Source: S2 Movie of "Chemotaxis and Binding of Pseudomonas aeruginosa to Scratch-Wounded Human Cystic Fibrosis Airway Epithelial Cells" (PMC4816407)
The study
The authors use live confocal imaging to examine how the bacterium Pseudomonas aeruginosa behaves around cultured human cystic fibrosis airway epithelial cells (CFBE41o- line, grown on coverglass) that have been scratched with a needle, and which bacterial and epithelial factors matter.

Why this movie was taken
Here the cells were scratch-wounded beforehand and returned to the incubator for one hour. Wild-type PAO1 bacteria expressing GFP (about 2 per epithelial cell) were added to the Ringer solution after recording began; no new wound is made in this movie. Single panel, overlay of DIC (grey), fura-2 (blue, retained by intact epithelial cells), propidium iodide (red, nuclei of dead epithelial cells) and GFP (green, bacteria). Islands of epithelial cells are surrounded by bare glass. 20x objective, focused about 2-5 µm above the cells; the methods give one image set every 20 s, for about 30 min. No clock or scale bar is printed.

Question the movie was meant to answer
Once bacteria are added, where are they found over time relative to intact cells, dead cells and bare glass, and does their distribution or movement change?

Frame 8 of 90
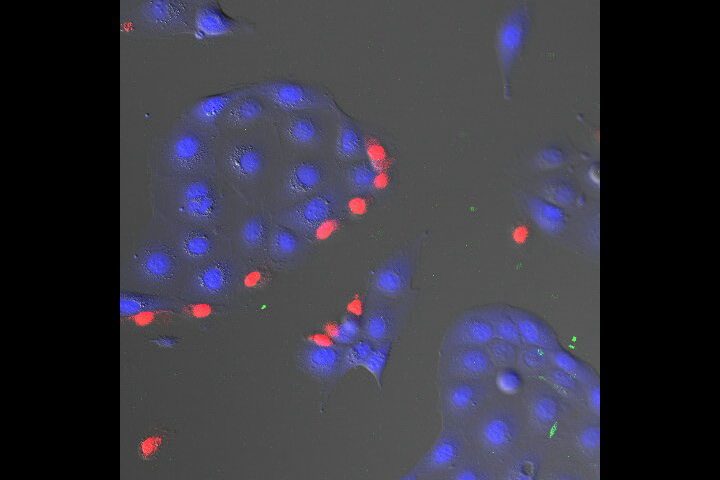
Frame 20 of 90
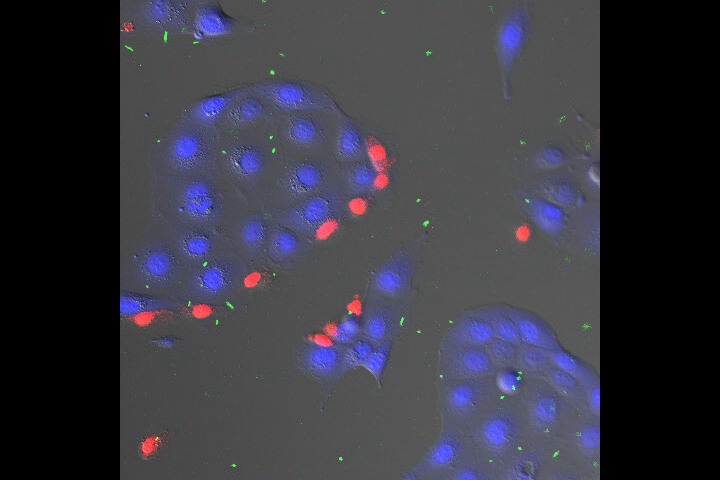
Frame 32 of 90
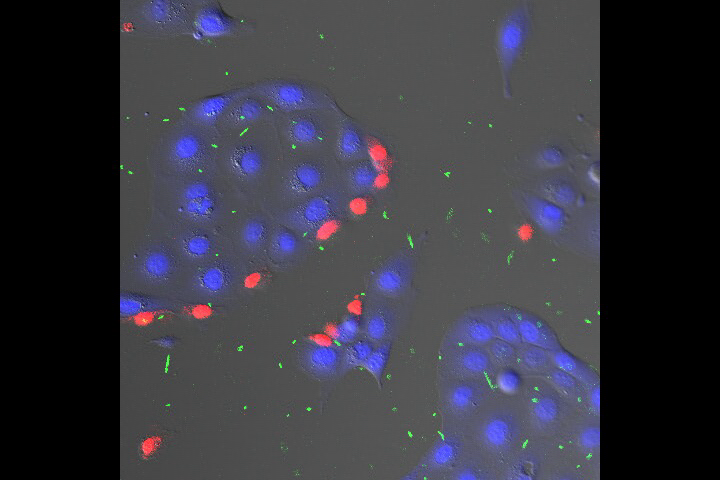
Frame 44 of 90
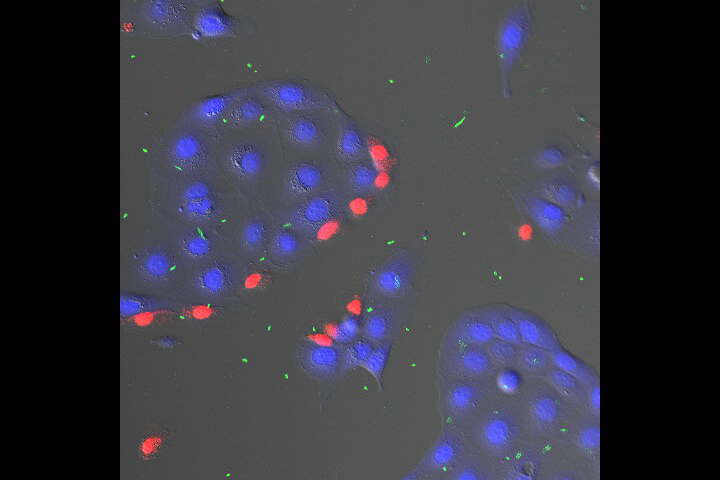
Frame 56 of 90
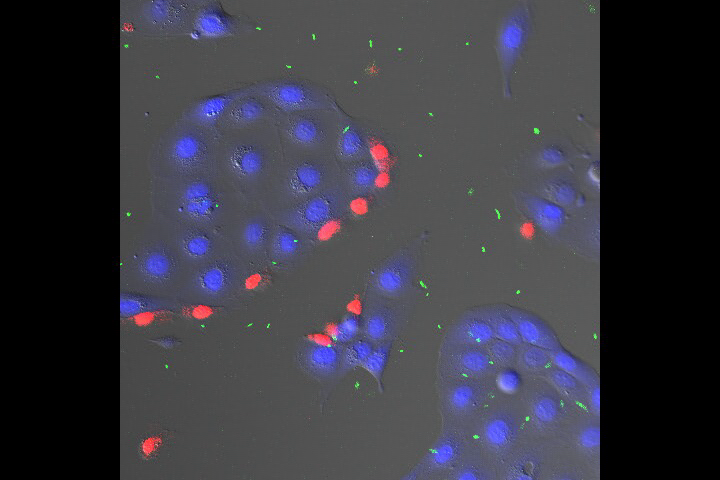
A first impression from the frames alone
Hour-old corpses no longer draw a crowd of wild-type PAO1. Seen: swimmers repeatedly cross corpses, even at their peak near frames 23-29, yet no halo or progressive cluster forms; the last frame is scattered much like the first populated ones. Established: PAO1 is chemotactic, and the companion fresh-wound movies described in the notes show fast crowding. Inference: a dead nucleus with remnants is not enough, so the cue is short-lived, probably a diffusible solute that escapes around the time of lysis. This separates being dead from being recently dead as the signal. Changes in the corpse surface or healing of its surroundings during the hour remain possible.

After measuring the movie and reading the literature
Hour-old dead cells draw no bacterial crowd
Swimming Pseudomonas added an hour after a scratch form no crowd around any of the old dead cells in this one movie, though a few linger on two of them, whereas they mob freshly damaged cells in the same dish; the paper already reports this and suggests that leaked amino acids have dispersed.

What cannot be tested comes first. There is one movie of hour-old wounds, no intermediate delays and no solute measurement. That the cue was lost by diffusion is therefore inferred, not seen.

What is seen. None of 12 dead-cell regions gathers a crowd of the kind that fresh wounds do. Bacteria first appear at frame 8 and peak at 98 objects at frame 23. At 16-32 px from corpses density stays between 0.74 and 1.13 of the field mean, and moving bacteria show no halo (0.81-1.16 at 8-16 px). The same code finds crowds at fresh wounds: 13-fold in S3, on the same coverslip, and 9-fold in S1. The batch was therefore responsive.

What goes against a strict reading. Within 12 px of corpses bacteria are 1.46 and then 1.62 times expectation, and density on nuclei reaches 4.1-fold at frames 61-75. Two of 12 corpses carry most of this: 4.0-fold and 2.9-fold, occupied in 71 and 55 of 75 frames by about one to three bacteria. Corrected for 12 tests, neither passes 0.05; the other ten are unremarkable. This is slight retention, not recruitment.

Dying versus dead. In S3, five of eight wound regions fall by at least a third from their peak, some while still red. One cell that lost fura-2 without a clear PI nucleus drew up to 42-fold and thinned as PI appeared. However, one region did not fall relative to background, two ended near maximum, and both fresh-wound movies end with corpses still enriched (9.7 and 3.7 near/far). Complete loss within an hour is thus consistent with S2 but was not followed.

Mechanism. The paper's che mutant does not respond, and pctABC deletion and tryptone greatly reduce the response (Figs 5, 6). I saw no crowd in those three movies, by eye only; counting S8 was uninformative. An amino-acid cue is well supported. Dispersal, dilution by handling, and healing of neighbours are not separated.

Source and literature. The authors made S2 to separate dead from dying cells. They state random swimming without accumulation, plot it flat in Fig 2B, show the fresh-wound control in Fig 2D-E, and propose equilibration of leaked amino acids. They also mention bacteria immobilised on dead cells. PMC5158079 reports P. aeruginosa adhering to 20-hour necrotic cells, so retention on old corpses is not new either.

Verdict: the observation holds in this movie with a small qualification, the interpretation is reasonable but partly untested, and both are already in the source paper.

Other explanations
1. Solutes diluted or removed by handling or medium change during the hour, rather than by diffusion (about 30%, not exclusive): not separable from S2; I did not find the exact handling in the passages read.
2. Inert batch or too few bacteria (under 3%): against, S3 on the same coverslip crowds.
3. Bacteria adapt or consume the cue (about 5% as cause in S2): in S3 some corpses lose bacteria while another gains them, so not general unresponsiveness; local consumption untested.
4. Corpse surface no longer sticky (about 5% as main cause): would not explain absent halo of moving bacteria; two corpses do retain a few.
5. Detection failure on red nuclei or focus (under 5%): the same code sees bacteria on corpses in S2 and crowds in S3; a small loss over red pixels was not calibrated.
6. Smaller or different lesion than in S3, or healing of neighbours (about 10%): single cells in S3 draw crowds, but lesion size was not matched.

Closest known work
PMC4816407 (source; passages and Figs 1, 2, 5, 6, 8 opened): same movie, contrast and explanation. Left over: counts per corpse only.
PMC5158079 (passages opened): P. aeruginosa PAK adheres to apoptotic cells and to necrotic cells incubated 20 h; cites the source. Same: bacteria on dead epithelial cells. Differs: adhesion on polarised MDCK cells, not gathering by swimming; it shows old dead cells can be sticky, in line with two corpses here.
PMC10653921, PMC6974571, PMC8875649 (not opened): PAO1 amino-acid-type chemoreceptors; no wounds.

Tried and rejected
Detection artefact over nuclei (no detections in frames 1-7, bacteria visible on nuclei). Inert batch (S3). Halo around old corpses. Steady growth of clusters. Enrichment shared by all corpses (two of 12 carry it). The largest immobile site, (30,78), is 67 px from a corpse. S8 as a quantitative control: too few green pixels, ratios swing from 0 to 9. First residency script stopped on a long lag and was rerun.

